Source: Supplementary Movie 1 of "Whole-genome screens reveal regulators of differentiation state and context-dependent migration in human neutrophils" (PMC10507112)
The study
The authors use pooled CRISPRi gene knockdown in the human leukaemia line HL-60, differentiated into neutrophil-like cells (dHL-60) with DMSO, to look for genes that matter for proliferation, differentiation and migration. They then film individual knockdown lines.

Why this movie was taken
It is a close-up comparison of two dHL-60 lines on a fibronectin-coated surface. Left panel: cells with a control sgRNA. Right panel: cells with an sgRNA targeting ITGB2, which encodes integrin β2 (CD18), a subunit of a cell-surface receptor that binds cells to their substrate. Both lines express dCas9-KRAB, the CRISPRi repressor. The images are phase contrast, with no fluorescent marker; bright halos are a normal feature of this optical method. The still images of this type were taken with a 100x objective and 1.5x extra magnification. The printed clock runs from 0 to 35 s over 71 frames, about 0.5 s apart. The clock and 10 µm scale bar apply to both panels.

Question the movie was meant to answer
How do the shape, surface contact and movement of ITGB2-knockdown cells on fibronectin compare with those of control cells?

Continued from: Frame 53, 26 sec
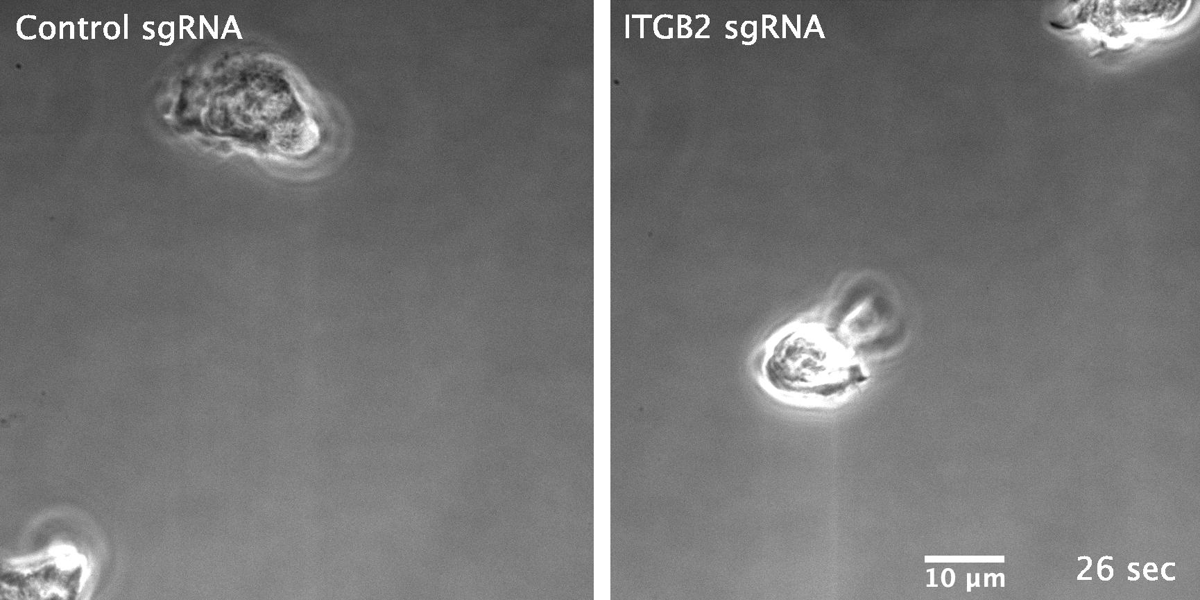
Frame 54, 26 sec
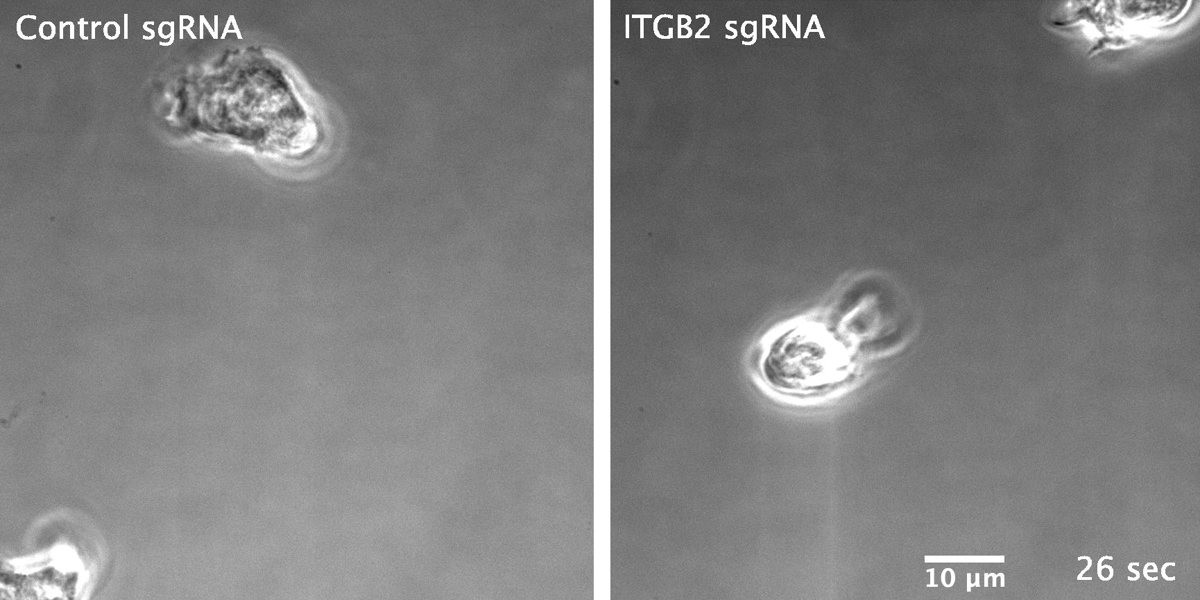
The ITGB2-knockdown cell loses its last sharp ruffles at the end where they had persisted, leaving a smoother, rounder outline within about half a second. The dark, pointed fold beside the raised lobe disappears and the halo closes around that flank, so the fold has probably been resorbed or has lifted off the fibronectin; a slight focus change could also hide it. The lobe reaches outward by about 1 µm and stays ringed, while the body shifts at most 0.5 µm the opposite way. Protrusion therefore continues above the surface with little useful traction. The partly visible knockdown cell's fingers look sharper and more separate, still without a sheet.

The upper control cell draws its scalloped flank folds into a smoother side, and its granular interior shifts about 0.5 µm toward a nearly stationary front fold. The rear lobe barely moves, so cell contents are probably moving into the front during a brief lull in travel. The lower control cell's visible rear barely changes.

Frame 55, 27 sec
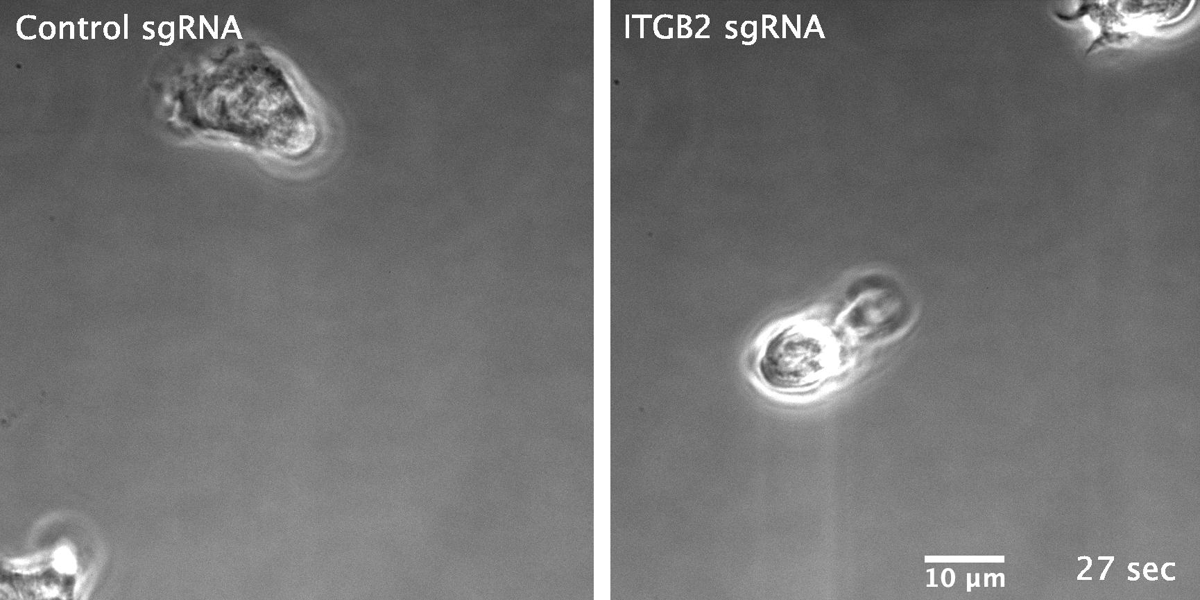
The ITGB2-knockdown cell continues to stretch between its body and the raised lobe without travelling as a unit. The lobe becomes rounder and more sharply set off by a neck, and the pointed fold inside it smooths into a curved outline. Its far edge barely advances, while the body slips about 0.5 µm the other way. The rounding and neck lean slightly towards a pressure-driven bleb, but a small change in height or focus could look similar. Either way, the lobe has still gained no visible hold on the fibronectin. One finger of the partly visible knockdown cell curves, as a poorly attached projection might.

The upper control cell stays in its lull: front and rear shift by less than about 0.5 µm, though the ruffled front flank spreads slightly outward, so protrusion has probably not stopped. Its weaker halo partly follows the panel's dimming, so it does not prove flattening. The lower control cell's bright rear compacts into a bead, probably through continued contraction or lifting.

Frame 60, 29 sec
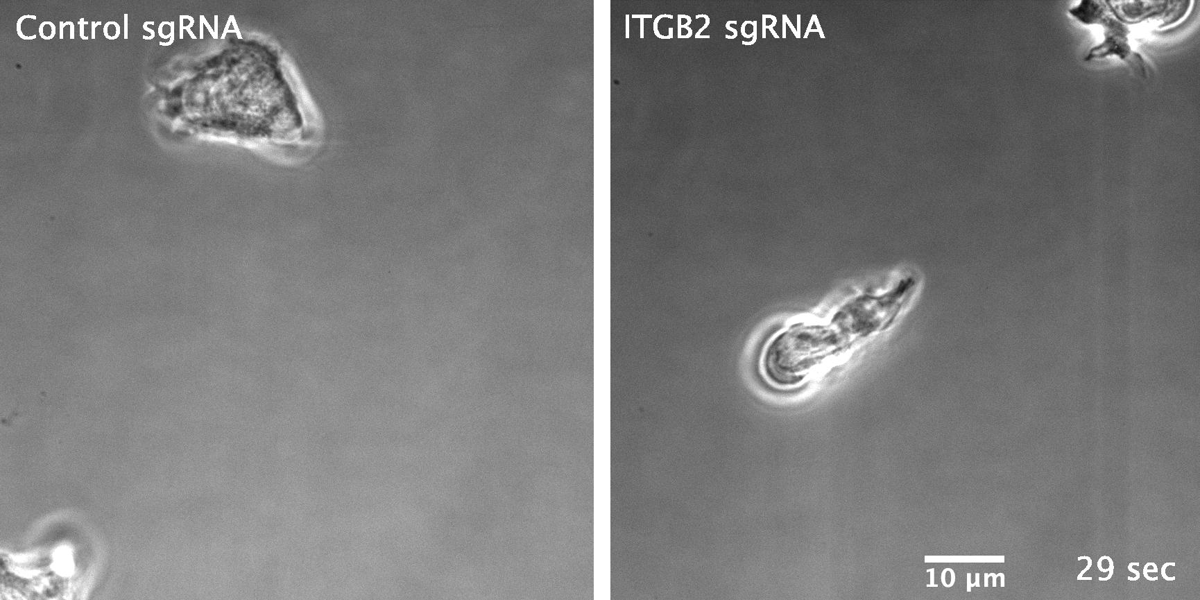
The ITGB2-knockdown cell appears to bring its raised lobe down toward the fibronectin while its opposite end lifts, so it probably seesaws rather than crawls. Between about 28 and 29 s the blurred, rounded lobe narrows into a sharp, ruffled point, while the body's smooth end gains clear rings. Opposite focus changes at the two ends suggest tilt; refocusing alone would not easily explain them. Granular contents now fill the widened neck, probably as cytoplasm flows into the protrusion. The dark, folded tip favours an actin-filled pseudopod over the bleb I leaned towards earlier. Its tip gains only about 1 µm and the rear hardly follows, so contact may be forming but traction is not yet evident.

The partly visible knockdown cell's fingers merge into a branched projection reaching 2–3 µm farther, without a broad sheet. The upper control cell ends its lull: its rear pulls in by 1–2 µm, leaving a faint fibre, while its front creeps forward. The lower control cell barely changes.

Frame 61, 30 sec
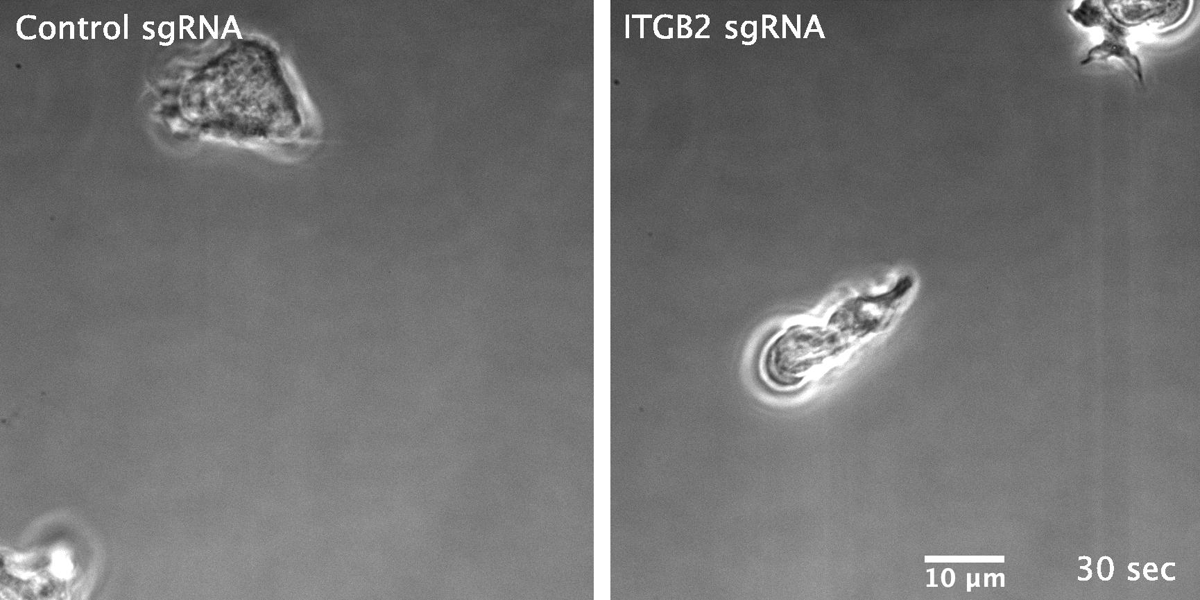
The ITGB2-knockdown cell gathers its new protrusion into a compact finger instead of spreading it, so contact with the fibronectin, if it has formed, is not yet producing travel. Its ruffled tip becomes a darker, blunter rod without gaining ground, probably as actin folds pack together. The opposite end stays in place and keeps its rings, so the tilt persists. A bright spot appears in the widened neck, perhaps a raised membrane fold or shifting cytoplasm.

The partly visible knockdown cell's branched projection sharpens into two pointed prongs joined by a concave edge, the longer reaching about 1 µm farther. It may be settling into the focal plane, with membrane stretched between stiff prongs or small attachments; a broad sheet is still absent.

The upper control cell keeps reshaping its front into finer spikes and folds, but its rear moves by no more than about 0.3 µm. Its thin rear fibre remains, so some attachment may persist there. The lower control cell's rear barely changes.

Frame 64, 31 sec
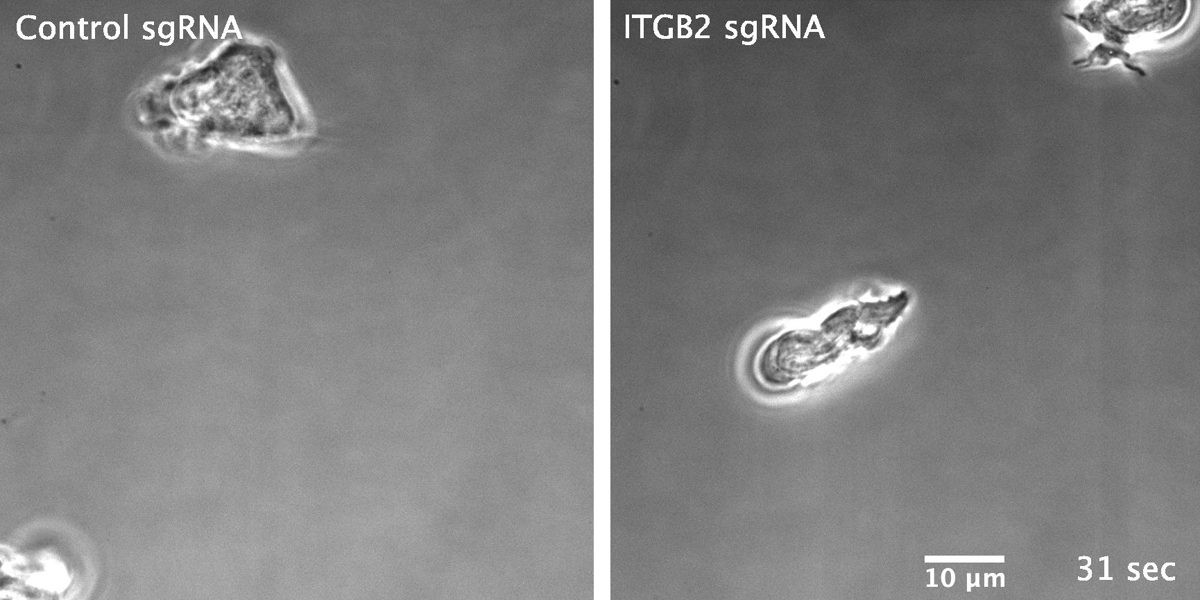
The upper control cell turns protrusion back into traction, while the ITGB2-knockdown cell's new finger loses ground. The control cell's front advances about 1.5 µm, a rounded internal contour follows by roughly 1 µm, and the rear edge pulls in by only about 0.5 µm. Protrusion is therefore leading again, with contents flowing in behind it. More than one thin fibre now trails from the rear corner, so part of that edge is probably still attached and slowing its release.

The knockdown cell's tip swings sideways and draws back by about 2 µm, and its compact rod opens into a jagged, ruffled wedge. The body slips roughly 0.5 µm the opposite way. Any contact at the tip was evidently too weak to hold it, though actin remodelling probably continues. The partly visible knockdown cell's longer prong first sends out a faint, thin extension, then swings aside and shortens by more than 1 µm, which weakens the idea that it was anchored.

The lower control cell resumes travel, its bright rear moving by 1–2 µm.

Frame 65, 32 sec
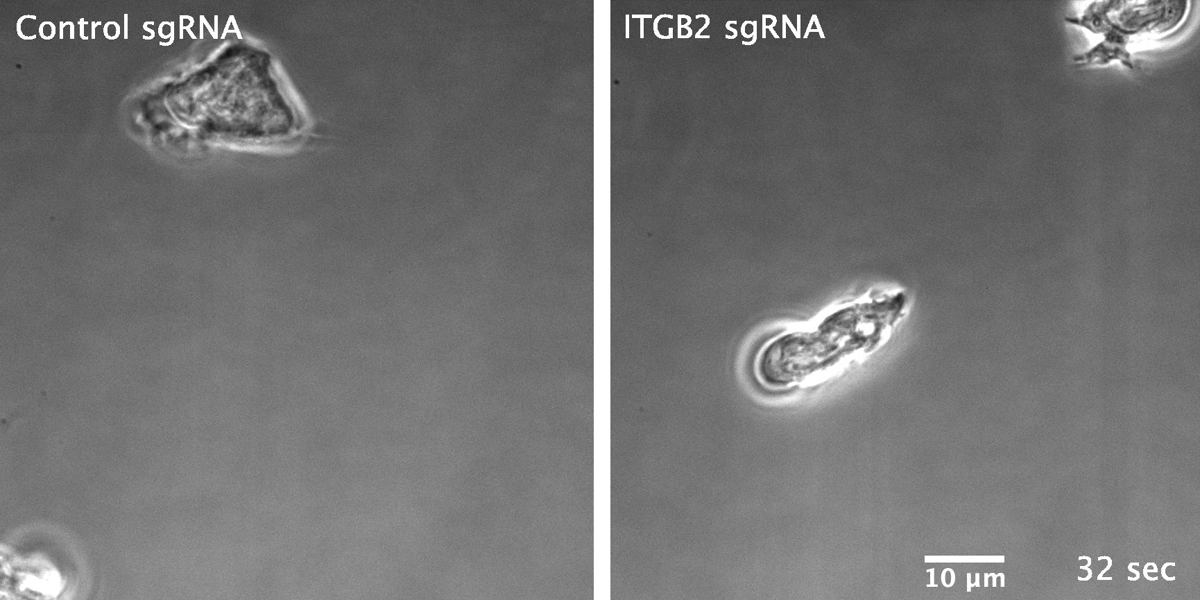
The ITGB2-knockdown cell fills its new protrusion with cell body instead of using it to pull forward. The dark, ruffled wedge shrinks to a small tip as granular material occupies more of the neck, so cytoplasm has probably flowed in while actin folds were resorbed. The tip retreats by no more than about 1 µm, and the opposite, ringed end stays put, so the cell is redistributing its contents without travelling. The partly visible knockdown cell draws in its longer prong by another 2 µm or so, again showing poor hold, while its other fingers largely keep their positions.

The upper control cell continues to lead with its front, which gains about 0.5 µm along with the rounded internal contour behind it. Its rear corner barely moves, and two trailing fibres are now clearer, with their far ends roughly in place. They are probably still anchored to the fibronectin, keeping the cell stretched until the rear releases. The lower control cell's visible rear hardly changes.

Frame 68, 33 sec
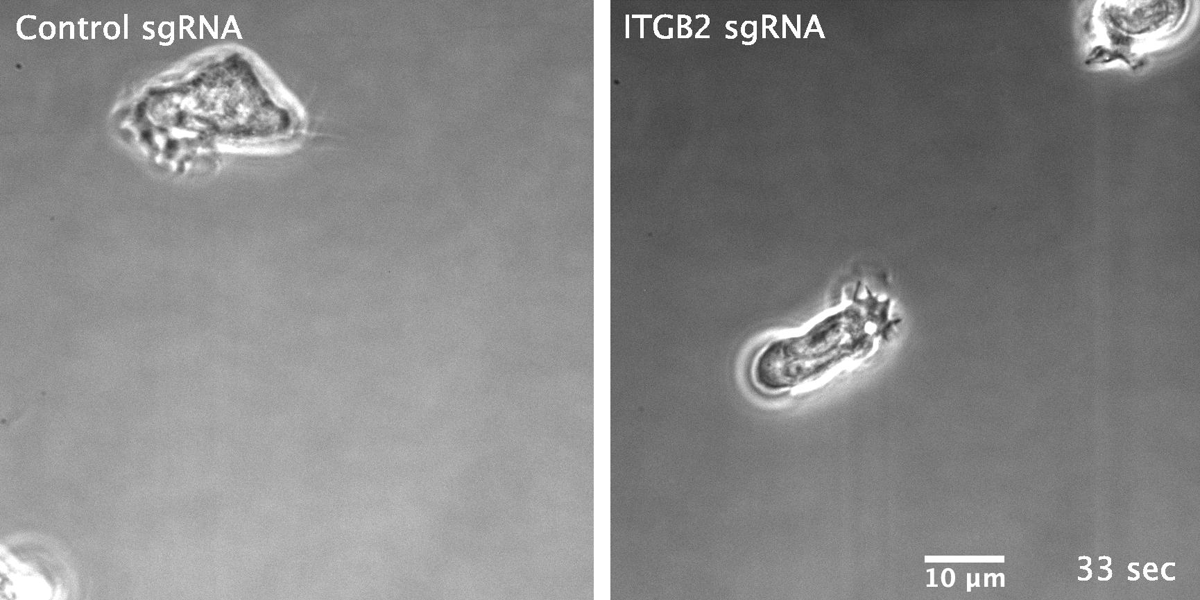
The ITGB2-knockdown cell re-ignites protrusion at its recently emptied tip, but splays it into spikes instead of gripping. The single tip draws back by about 1–2 µm and is replaced by a crown of short, dark spikes, probably newly bundled actin or folded membrane. A blurred projection also rises beside them, probably above the fibronectin. The opposite, ringed end barely moves and the neck evens out, so the cell again reorganises its front without travelling. The partly visible knockdown cell withdraws one finger by about 2 µm, and its remaining prongs shift with it, again suggesting weak hold.

The upper control cell's front gains about 1.5 µm and its flank breaks into many small ruffles, while the rear corner pulls in by about 0.8 µm. The far ends of its trailing fibres stay roughly in place and more fibres emerge along the rear, strengthening the view that it is still peeling from anchored sites. The lower control cell's rear moves on by 1–2 µm.

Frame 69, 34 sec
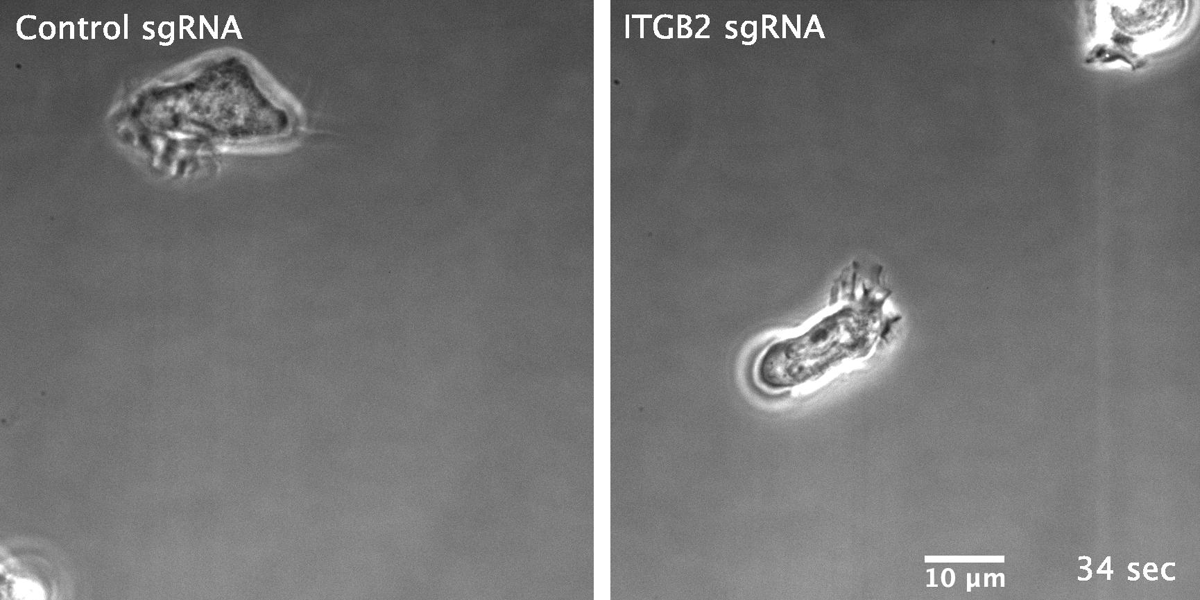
The ITGB2-knockdown cell turns its blurred, raised projection into a comb of separate fingers, still without building a sheet. Several dark fingers, roughly 3–4 µm long, now stand sharply beside the earlier crown of spikes. They have probably come down toward the fibronectin or bundled actin in place. Their farthest tips lie about where the blurred projection already reached, so this is more reorganisation than advance. The opposite end keeps its rings and its edge draws in by at most about 0.7 µm, so any touchdown is not yet pulling the body along. The partly visible knockdown cell's prongs barely change.

The upper control cell stretches its flank ruffles into longer, parallel folds and gains about 0.5 µm at the front. Its rear corner and the tips of its trailing fibres stay in place, so rear attachment probably still limits travel. The weaker contrast follows the panel's dimming and does not show flattening. The lower control cell's rear moves on by about 1 µm.

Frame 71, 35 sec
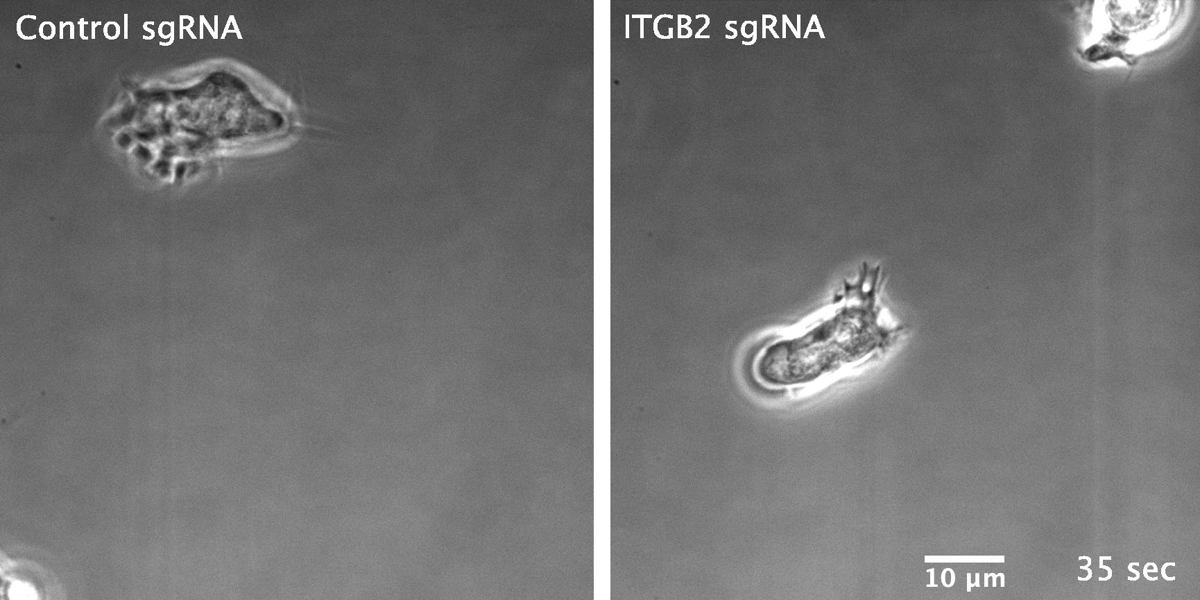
The upper control cell keeps pulling itself forward by its front, and its stretched side is now giving way. Its front gains about 1.5 µm while the tall shoulder sinks inward by roughly 1 µm, probably through cortical myosin II contraction or partial release from the fibronectin. The rear corner follows by only about 0.5 µm, and the fibre tips behind it stay put, so that attachment still holds. The flank folds bunch into dark knobs, probably compacted actin ruffles.

The ITGB2-knockdown cell gathers its comb of fingers into a tight fork and draws the neighbouring spikes into one point reaching about 1 µm outward. Its opposite end does not follow, so the touchdown suggested earlier has produced no visible pull. The partly visible knockdown cell merges its prongs and shows a thin new fibre.

Across these few cells, low β2 leaves protrusion and polarity changes active but goes with little flat spreading or sustained travel. This is consistent with weak substrate coupling, though adhesion itself was not measured.

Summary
Neutrophil-like cells crawl by coupling actin-driven protrusion and rear contraction to the substrate through integrins. Both control cells did this in cycles. The lower one released its two thicker trailing fibres at about 6–7 s and kept one fine fibre anchored until about 11 s, and its uropod probably lifted off at 10–12 s. It travelled roughly 18 µm by 12 s and had largely left view by 35 s. The upper one spread a thin sheet, compacted by 12 s, and formed a knob at 15–18 s. It re-spread at 20–22 s, drew in its lifted rear by 25 s, paused near 26–27 s, then led with its front while rear fibres held. It travelled about 37 µm overall.

The fully visible ITGB2-knockdown cell first moved its ruffled front and rear a few micrometres, and at 9–12 s spread a blurred, raised sheet about 12 µm across around its tuft. Ruffles appeared at the opposite end at about 15 s, and its front tuft then collapsed by 20 s. A raised lobe grew from about 23 s, became a pointed protrusion by 29 s, then split into spikes and fingers at 33–35 s. The cell shifted by up to about 6 µm at 13 s and ended only about 4 µm from its starting position.

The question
The movie answers partly. At 0 and 8 s, control cells show broad, ragged fronts or anchored and trailing fibres, whereas the knockdown cell is narrow with a strong halo and small tufts. Its broadest sheet, at 9–12 s, stays out of focus and is not laid flat. At 26, 30 and 35 s it extends lobes and fingers with little body travel, while the upper control cell keeps advancing. Low β2 therefore accompanies poor flat spreading and traction, not loss of protrusion, sheet formation or polarity. The contrast is not absolute: control spreading is transient, controls also raise parts off the surface, and the upper control cell is narrower with a stronger halo at 35 s. Spreading and travel can also separate: in Supplementary Movie 2, several FLCN- and LAMTOR1-knockdown cells spread widely yet stay near their starting places. Only one knockdown cell is fully visible here, adhesion was not measured, and residual β2 or other integrins could provide its remaining contact.

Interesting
1. Polarity switch. The knockdown cell moved protrusion to its former rear (15–30 s), and the new ruffles appeared before the old front collapsed. Adhesion may help stabilise the front, or this may be spontaneous turning. In HL-60 cells in channels, the rear of strongly polarised cells resists reorientation while weakly polarised cells reorient (PMC8595366), so weak polarity is one guess. The switch is clear; its link to β2 is uncertain. Count switches in many cells, with Rac and myosin II reporters and β2 re-expression.

2. Raised protrusions: a sheet (9–12 s), then a lobe that became pointed and folded (23–30 s). HL-60 cells on fibronectin build free-standing sheets and rosettes that are hard to recognise in two-dimensional views (PMC5614560), so these may be ordinary pseudopods that fail to attach; a bleb filling with actin is also possible for the lobe. Touchdown is moderately likely; the mechanism is open. Use actin and membrane markers with 3D and TIRF imaging, and Arp2/3 or myosin II inhibition. Confinement would test whether such protrusions drive movement without β2.

3. Uropod lift-off and fast travel in controls. Lifting may reduce drag once rear fibres release. Lift-off is likely, but its effect on speed is a guess. On the printed clock the upper cell averages about 1 µm/s, above the usual neutrophil range. The same control recording in Supplementary Movie 2 is printed at 1 s per frame instead of 0.5 s, at the same scale, which would halve that to about 0.5 µm/s. The raw timestamps must settle this before any rate is used. Then pair 3D or interference-reflection imaging with myosin II or talin perturbation.

